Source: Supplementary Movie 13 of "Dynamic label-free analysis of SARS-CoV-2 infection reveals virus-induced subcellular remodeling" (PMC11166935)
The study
The authors use label-free holotomographic microscopy, which maps refractive index, with machine-learning segmentation to follow organelles in living U2OS cells (human) expressing ACE2 during SARS-CoV-2 infection. Uninfected cells and other conditions are filmed separately.

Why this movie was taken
It is one of four representative movies of cells infected with the Omicron BA.1 variant. Both panels show the same field. Right: refractive index signal in grey (brighter means higher index, linearly linked to biomolecule content). Left: the same signal overlaid with computed masks, not fluorescent labels: nuclei cyan, nucleoli magenta, mitochondria red, lipid droplets green; the white line is the cell segmentation outline. Images are maximum projections of 3D volumes (-2 to +6 µm around focus). The printed clock runs from 00h00 to 37h00, over 74 frames (about 30 min per frame, inferred). Methods say imaging began 3 h after infection; whether the clock counts from imaging start is not stated. Scale bar 20 µm.

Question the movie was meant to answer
Do the cells and their nuclei, nucleoli, mitochondria and lipid droplets change in shape, number, size or position during infection, and when?

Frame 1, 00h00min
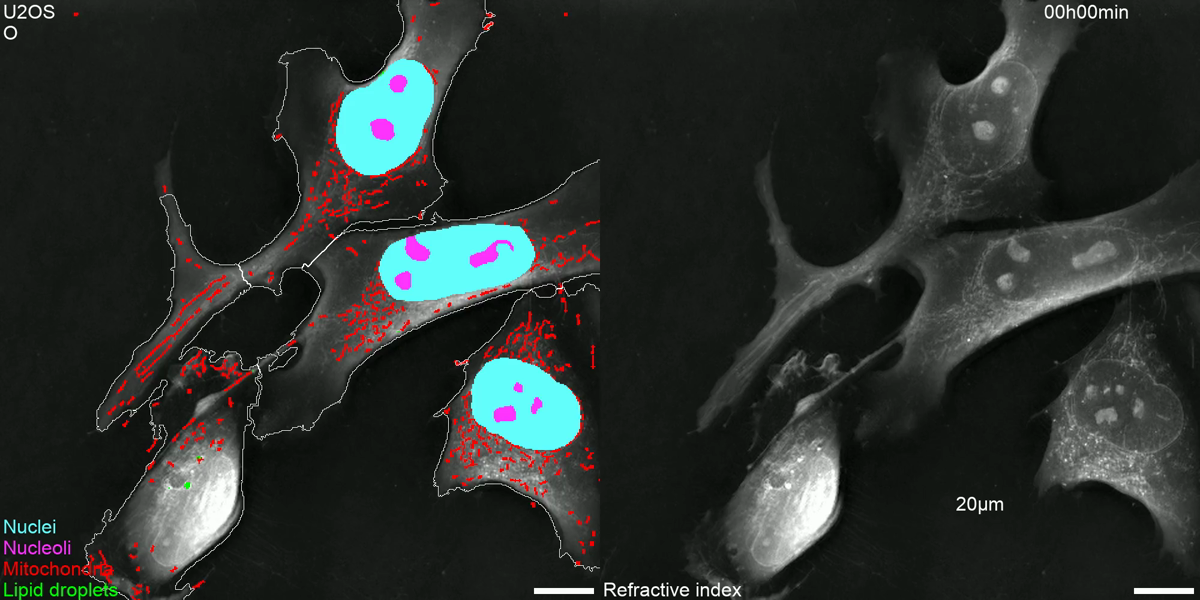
These are human U2OS osteosarcoma cells made permissive by ACE2, the receptor that Omicron's spike binds to enter. SARS-CoV-2 replicates in the cytoplasm, where in other work it remodels ER into replication compartments, draws on host lipids and disturbs mitochondria; viral proteins can also reach the nucleolus, the site of ribosome production. The movie asks whether, and when, such stress reshapes these organelles. No viral marker is present, so infection of an individual cell can only be inferred.

At the start, three cells look healthy: they are well spread, with long adherent processes and smooth oval nuclei. Each nucleus holds two to four compact nucleoli, dense with RNA and protein and so high in refractive index. Their mitochondria form short rods and threads, crowded beside the nucleus and aligned along the extensions, probably following microtubules. Lipid droplets are almost absent, suggesting little stored neutral lipid. By the printed bar these nuclei would be about 40 µm long, twice those of uninfected U2OS cells in the study's control movies, so the bar is probably about two-fold off; distances in these notes are scaled to control nuclei of about 21 µm.

The fourth cell is compact and much brighter, so its contents are more concentrated or its body thicker. It may be poorly spread, stressed or preparing to divide; one frame cannot decide. Its nucleus is unmasked although a faint outline is visible, and some "mitochondria" on its ruffled edge are probably membrane folds.

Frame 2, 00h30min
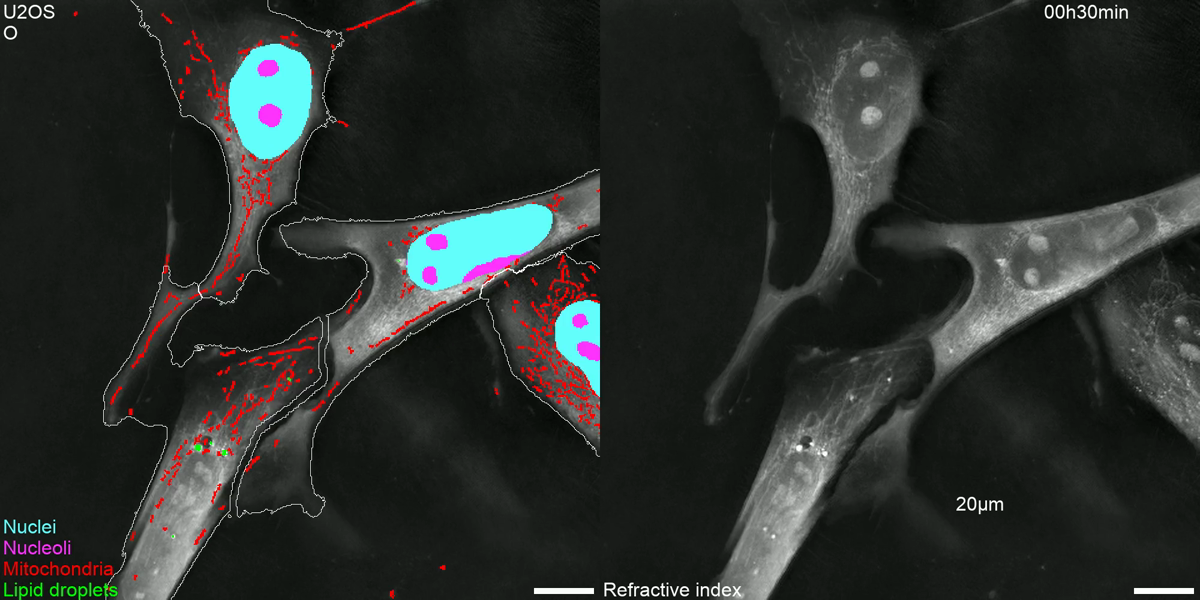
The cells are crawling and reshaping while their nuclei and nucleoli stay intact, so this interval shows motility rather than clear viral damage. The upper and right-hand cells carried their nuclei roughly 15-20 µm, nearly a nuclear length, in different directions, which rules out simple stage drift. This is quick, but uninfected U2OS cells in the study's control also commonly move their nuclei about 10 µm per half hour in the first hours, so it need not reflect infection. Actin-driven protrusion and myosin contraction probably power this.

The middle cell withdrew its broad lamella, leaving two arms around a concave edge. Its cytoplasm became brighter, probably because it thickened, which may hide mitochondria and explain their sparser mask. Its new crescent-shaped "nucleolus" at the nuclear edge is probably mis-segmented cytoplasm, since a faint nucleolus remains unmasked nearby.

The compact fourth cell spread a thin front toward the middle cell, with mitochondrial threads aligned along it. That argues against the earlier suggestion that it was about to divide. A few droplets are masked beside a dark, vacuole-like spot, too few to suggest lipid build-up.

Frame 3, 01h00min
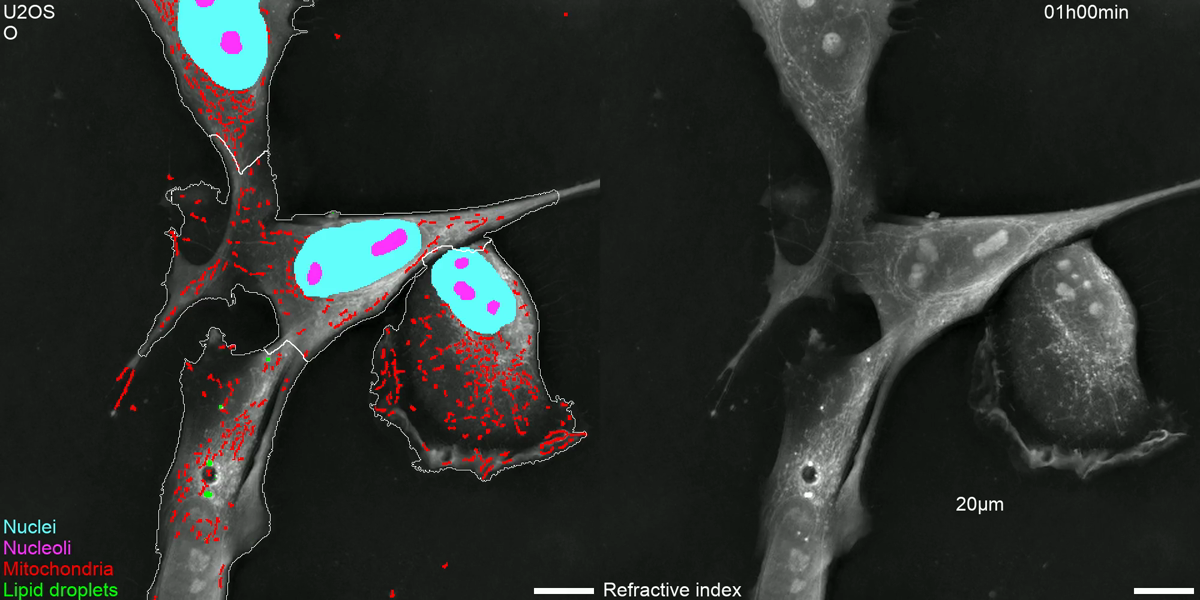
The cells keep migrating, and their nuclei and nucleoli remain intact, so nothing yet points clearly to viral injury. The middle cell's nucleus moved about 20 µm toward the upper cell, while its opposite arm thinned into a tail, as expected when the rear retracts. Its front now meets the upper cell's tail. The mask assigns that tail to the middle cell, but this contact or overlap is not evidence of spike-driven fusion.

The right-hand cell is clearly polarised: its nucleus sits at the rear, mitochondria fan out ahead, and a ruffled lamella, probably actin-driven, faces away from its neighbour. Most "mitochondria" on the ruffles are probably folds. The short segments elsewhere could reflect fission or a broken mask.

The middle cell's elongated nucleolus is now masked, supporting the view that the earlier crescent was an artefact. In the fourth cell, the dark vacuole-like compartment is rounder and clearer, possibly a macropinosome, and droplets remain few.

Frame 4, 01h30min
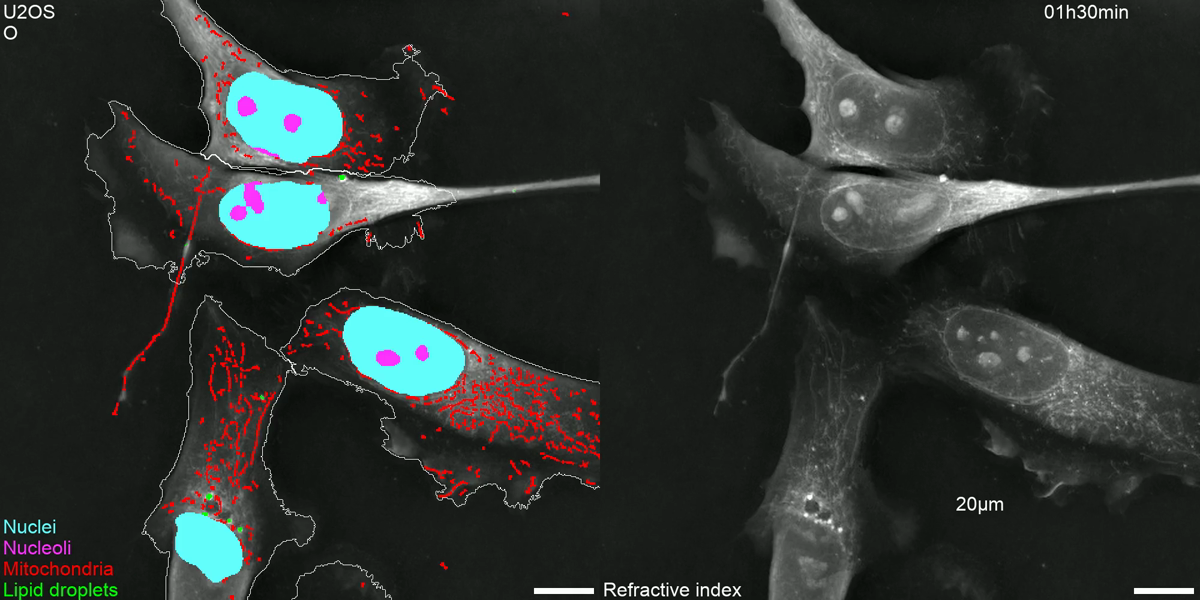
The cells are still migrating quickly, and their contact has broken cleanly, so the earlier touching did not lead to fusion. The upper and middle nuclei each travelled roughly 15 µm and now lie side by side, with a dark gap between the two cells. The arm that overlapped them has thinned to a beaded strand, probably a retracting tail; its continuous "mitochondrion" is the strand itself, mis-segmented.

The middle cell's cytoplasm is bright and fibrous where it narrows into its long tail, probably thickened by contraction, which would hide mitochondria there. Nucleoli remain compact, and the masked slivers at nuclear edges are likely artefacts.

The right-hand cell, if it is the same one, has elongated and repolarised, and its larger nuclear outline fits flattening. The fourth cell has thinned, revealing long mitochondrial threads, which argues against widespread fragmentation there. Bright granules cluster beside its vacuoles, near the nucleus; only some are masked as droplets, and others may be lysosomes.

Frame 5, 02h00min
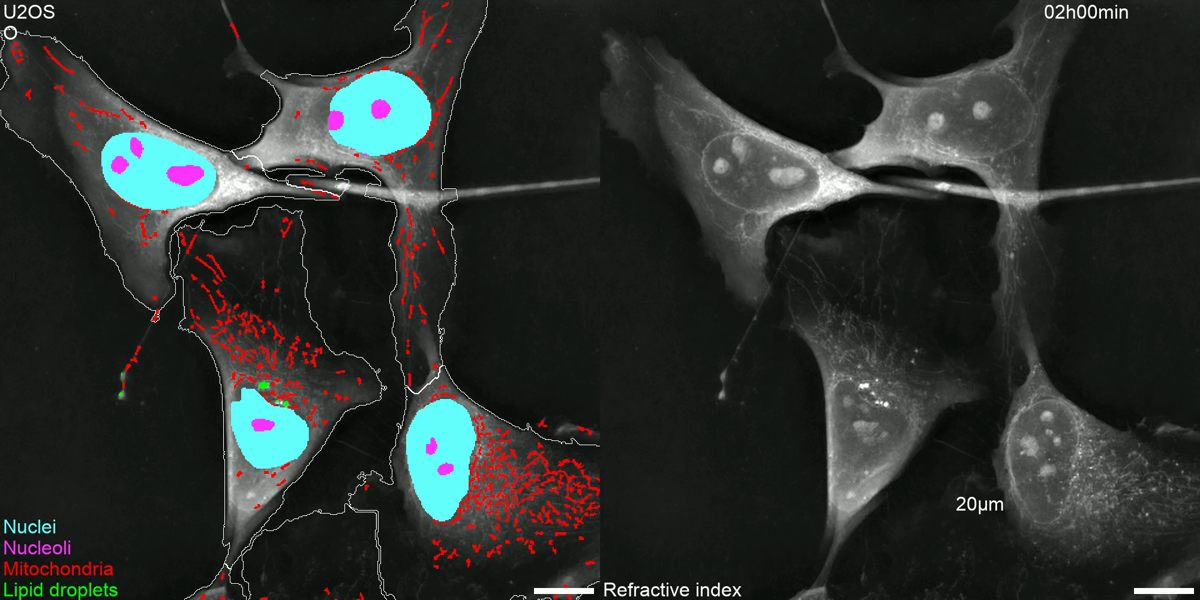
The cells are still dispersing quickly, with nuclei and nucleoli intact, so migration remains the dominant process and viral injury is not evident. The upper and middle nuclei each moved about 15-20 µm and separated, yet the cells touch again at the middle cell's tapered rear. Their separation at 01h30 was therefore not lasting, though distinct bodies still argue against fusion. The beaded strand has thinned while its tip hardly moved, supporting an adhesion-anchored retraction fibre; its tip "droplets" are probably cytoplasmic beads.

The upper cell has laid out a long arm to the right-hand cell, with mitochondria aligned along it, probably on microtubules. The right-hand nucleus kept its several nucleoli, although only two are masked, which supports its identity.

The fourth cell advanced about 20 µm behind a broad, thin lamella. Its mitochondria are threads at the front but short and crowded near the nucleus, so fission there is possible but unproven. Bright granules persist beside the nucleus without clear lipid build-up.

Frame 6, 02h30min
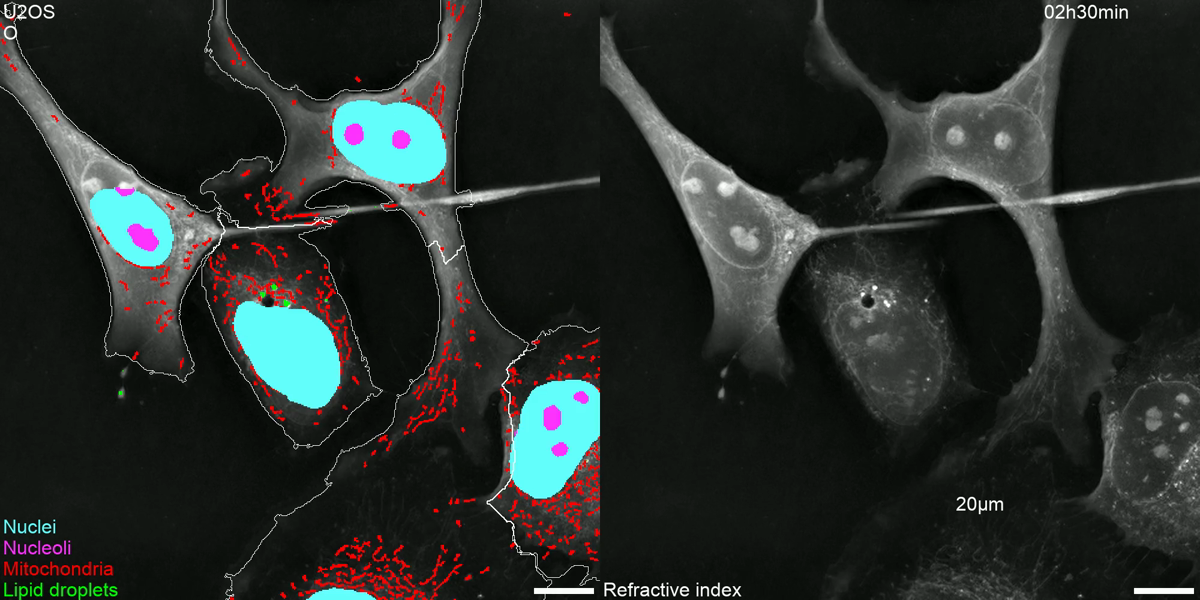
The cells are still migrating, with nuclei intact, so viral injury is still not evident. The fourth cell pulled up its rear: its nucleus moved about 14 µm toward the middle cell while its front hardly advanced and its long tail disappeared. This fits rear contraction catching up after the earlier protrusion. Its nucleus looks broader, probably flattened as the cell spread. Its nucleoli have lost their mask but remain visible as pale, irregular bodies, so they are not gone, although their lower contrast is worth following. The vacuole, about 2 µm wide, is now sharply dark and so probably fluid-filled; the bright granules around it show no clear increase.

The right-hand nucleus moved about 20 µm away, while the upper cell's arm fanned out at its end, carrying aligned mitochondrial threads. The outline splits that continuous arm and joins its end to a fifth cell now entering below, another segmentation error.

The middle cell's nucleus is only partly masked; its nucleoli remain compact.

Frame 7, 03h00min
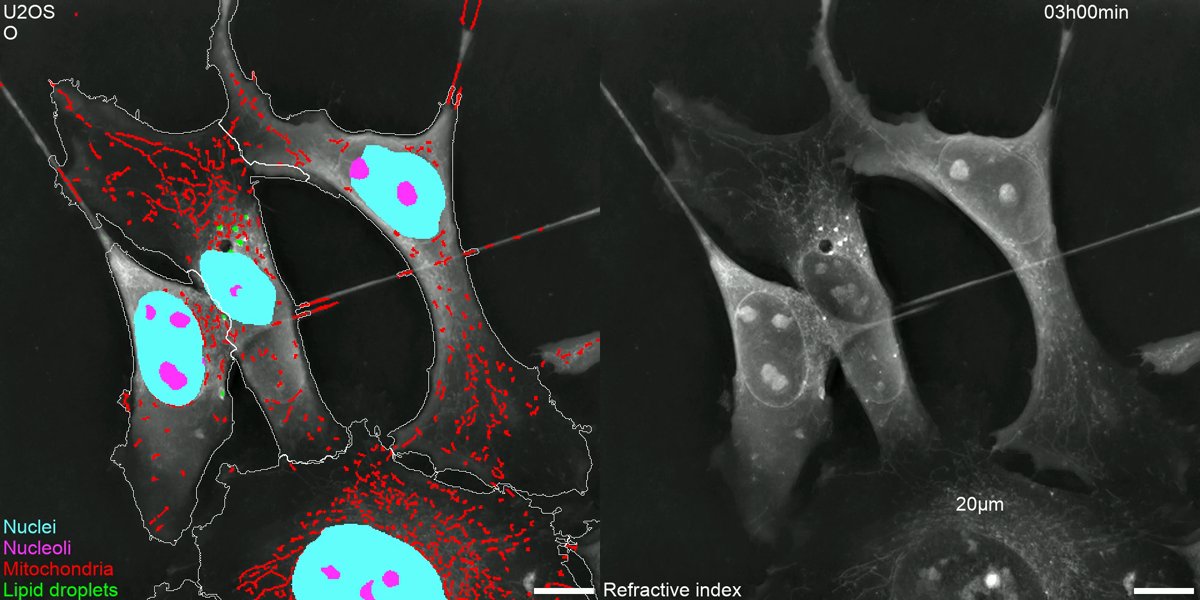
The fourth cell has crawled beneath or over the middle cell's taut tail strand, and its nucleus is pinched on the way. Its nuclear outline was one broad oval; now a smaller masked lobe lies on one side of the strand, with a second, unmasked lobe on the other, each closed by a bright nuclear rim and drawn in at the strand. A dumbbell nucleus under the strand is the likeliest reading, though overlap could mimic part of the constriction. This would be mechanical strain, not evidence of viral injury.

Its vacuole and bright granules advanced about 12 µm with the nucleus, behind a new lamella carrying long mitochondrial threads, so its mitochondrial network is not generally fragmented. Pale nucleoli persist, only one partly masked, and droplets remain few.

The middle cell's nucleus travelled about 20 µm the opposite way, yet its tail still spans the gap. Its three masked nucleoli show that the bright bodies at the nuclear edge were real. The right-hand nucleus has left the field, while the fifth cell moved in with an intact nucleus and abundant mitochondria.

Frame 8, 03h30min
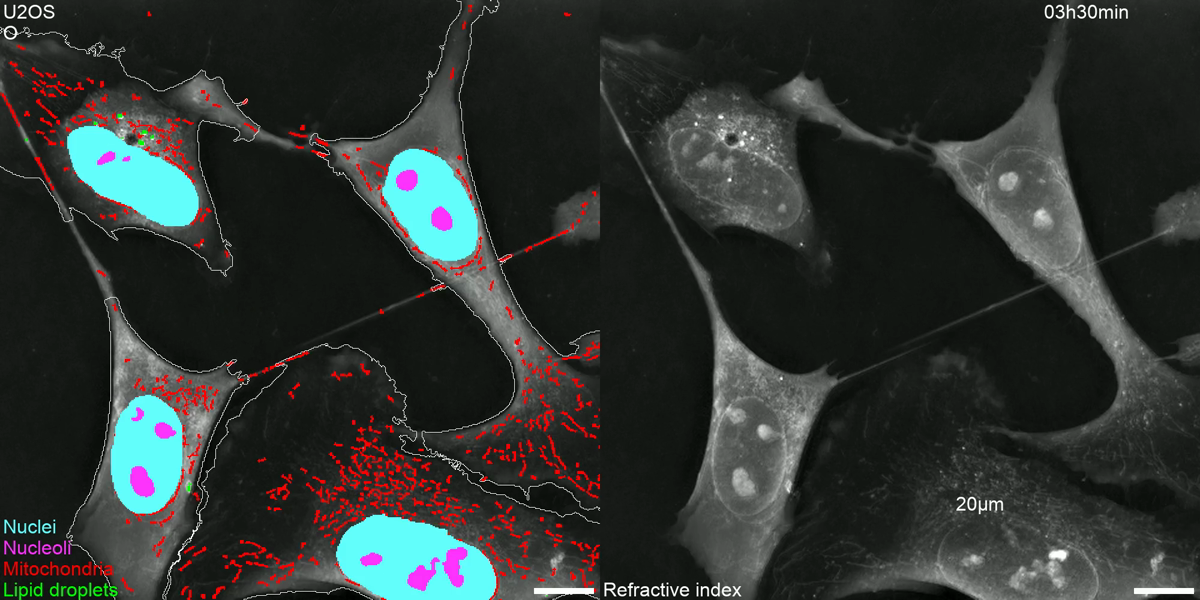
The fourth cell has pulled free of the middle cell's strand, and its nucleus has emerged intact. It is now one long, smooth oval with pale nucleoli at both ends, where a smaller masked lobe and an unmasked one lay on either side of the strand. This supports the dumbbell reading and suggests a largely elastic squeeze. Most nucleoli there remain visible but unmasked.

The vacuole and bright granules moved with the nucleus, roughly 25 µm, while the rear shortened to a tapered tip, so contraction probably drew the cell body forward. Mitochondria still lead, but as shorter pieces than before. Thickening could hide threads, so fission is unproven; droplets remain few.

The middle cell's nucleus moved about 19 µm the other way, and its edge is drawn to a point where the strand attaches, as expected under tension. The upper and fourth cells have drawn apart to a thin bridge, again arguing against fusion. The fifth cell is spreading a thin lamella into the vacated space. Viral injury is still not evident.

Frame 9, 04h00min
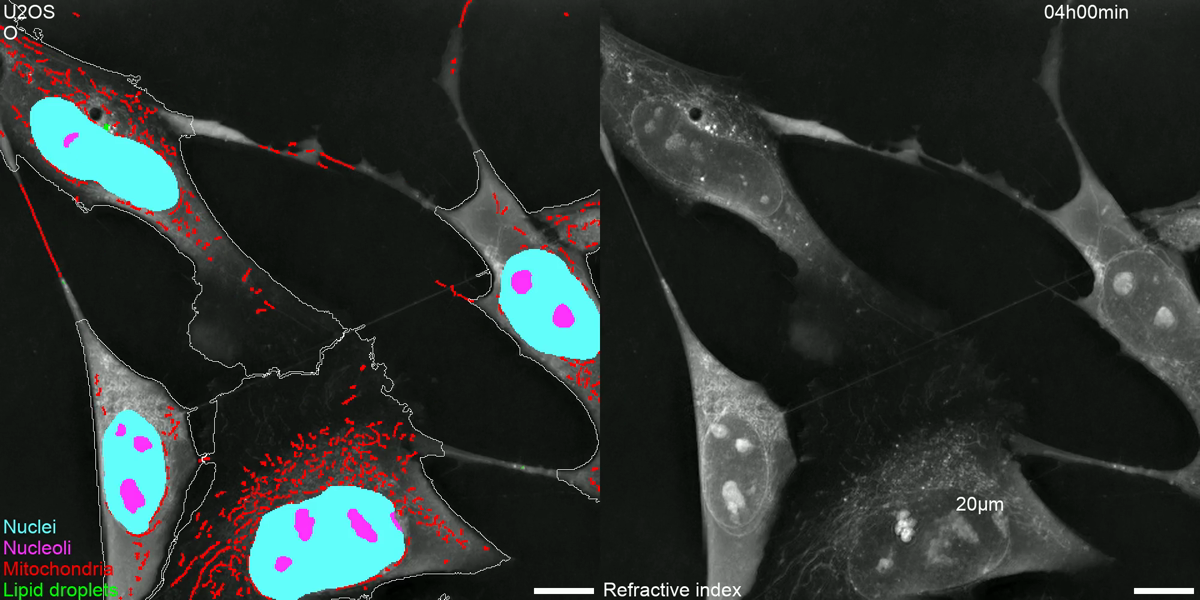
The cells are repolarising and pulling apart, and their nuclei and nucleoli remain intact, so viral injury is still not evident. The upper cell's nucleus travelled about 27 µm away from the fourth cell. Their bridge stretched into a long, beaded tether, and its other tail thinned too, as expected when the body advances while old adhesions still hold. Attachment without merging again argues against fusion.

The fourth cell's tapered tip, which I called its rear, has spread into a thin lamella toward the fifth cell, with mitochondria trailing into it, so actin protrusion probably restarted there. Its nucleus shows a slight waist, so recovery from the squeeze may be less complete than I suggested. The dark vacuole is still about 2 µm wide, as at 03h00, so it is not swelling; masked droplets remain few.

The fifth cell's nucleus moved about 15 µm toward the middle cell, behind a broad lamella. Its mitochondria are mostly short rods radiating around the nucleus, with longer ones at the margin, so general fragmentation is not established. The very bright bead cluster masked as a nucleolus could instead be granules overlying the nucleus.

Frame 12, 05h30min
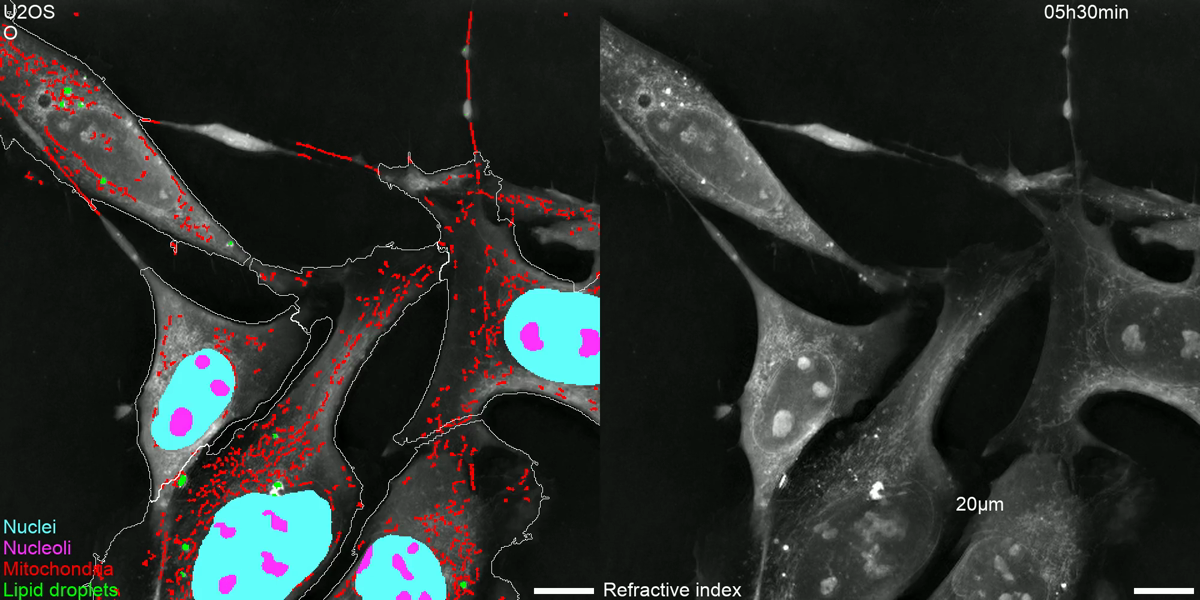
The cells are switching between spreading and contraction, with no clear viral injury yet. The fifth cell first pushed mitochondria into its broad lamella as long, parallel threads, probably along microtubules. It then pulled its sides in, leaving an arm that reaches the upper cell. Its mitochondria look shorter again but stay aligned, so their apparent length varies with cell shape rather than declining steadily.

Its bright bead cluster slid off the nucleus to the nuclear edge and is now partly masked as lipid droplets. That confirms granules, not a nucleolus; its nucleoli are paler and irregular.

The fourth cell met the fifth broadly, then retracted to a narrow tip, leaving two distinct bodies, so contact still did not mean fusion. It is now a thicker spindle, and its nucleus remains visible although unmasked. Slightly more droplets are masked beside its persistent vacuole and in the fifth cell, too few to establish lipid accumulation.

The middle cell is opening a lamella, while a sixth cell has entered beside the fifth.

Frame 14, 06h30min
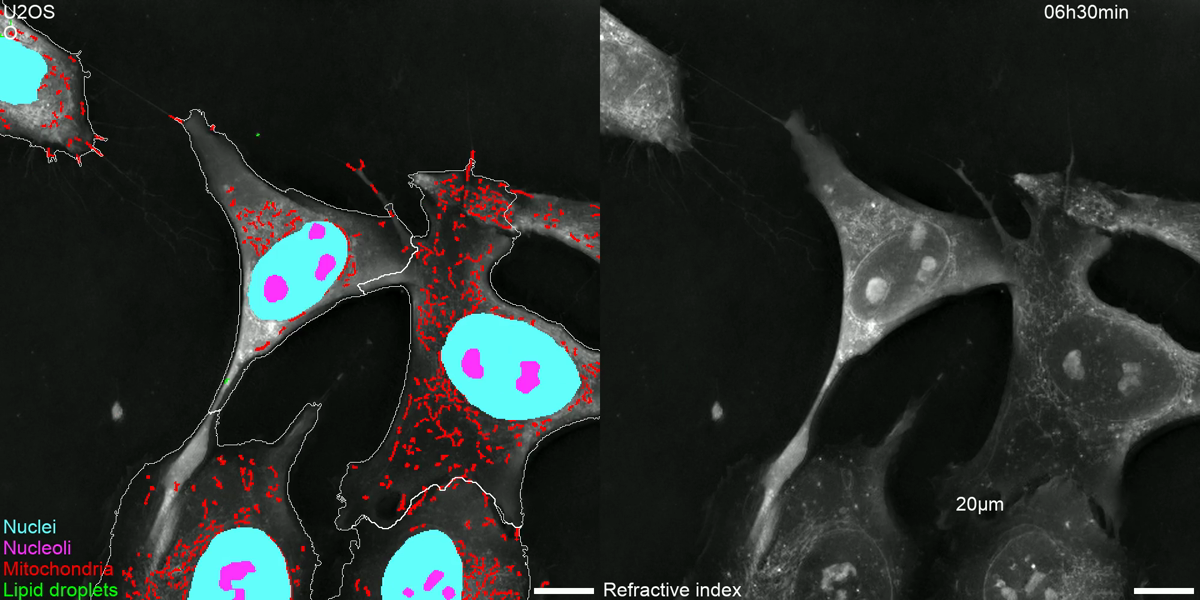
The cells are releasing old attachments and contracting, with no clear viral injury. The middle cell ran through a full cycle: it first drew into a narrow, bright body whose nuclear and most mitochondrial masks vanished, then re-spread as a dimmer triangle with the same three nucleoli. Such quick reversal points to myosin-driven thickening, not lasting change in organelle content. Its nucleus moved nearly 30 µm, leaving a tail, thick in places, along the fifth cell, whose own arm shrank to a short spike.

The beaded tether from the upper to the fourth cell let go; its bead rounded up near the upper cell, as expected if tension was released. The fourth cell withdrew its narrow tip and left fine retraction fibres behind.

The upper cell is spreading into the vacated space; its mitochondria lay in long parallel threads, then in shorter scattered pieces, again tracking shape. Its arm also overlaps a separate granular cell that has come in beside it. It now touches the middle cell, but a sharp index step suggests two separate bodies. Droplets remain few.

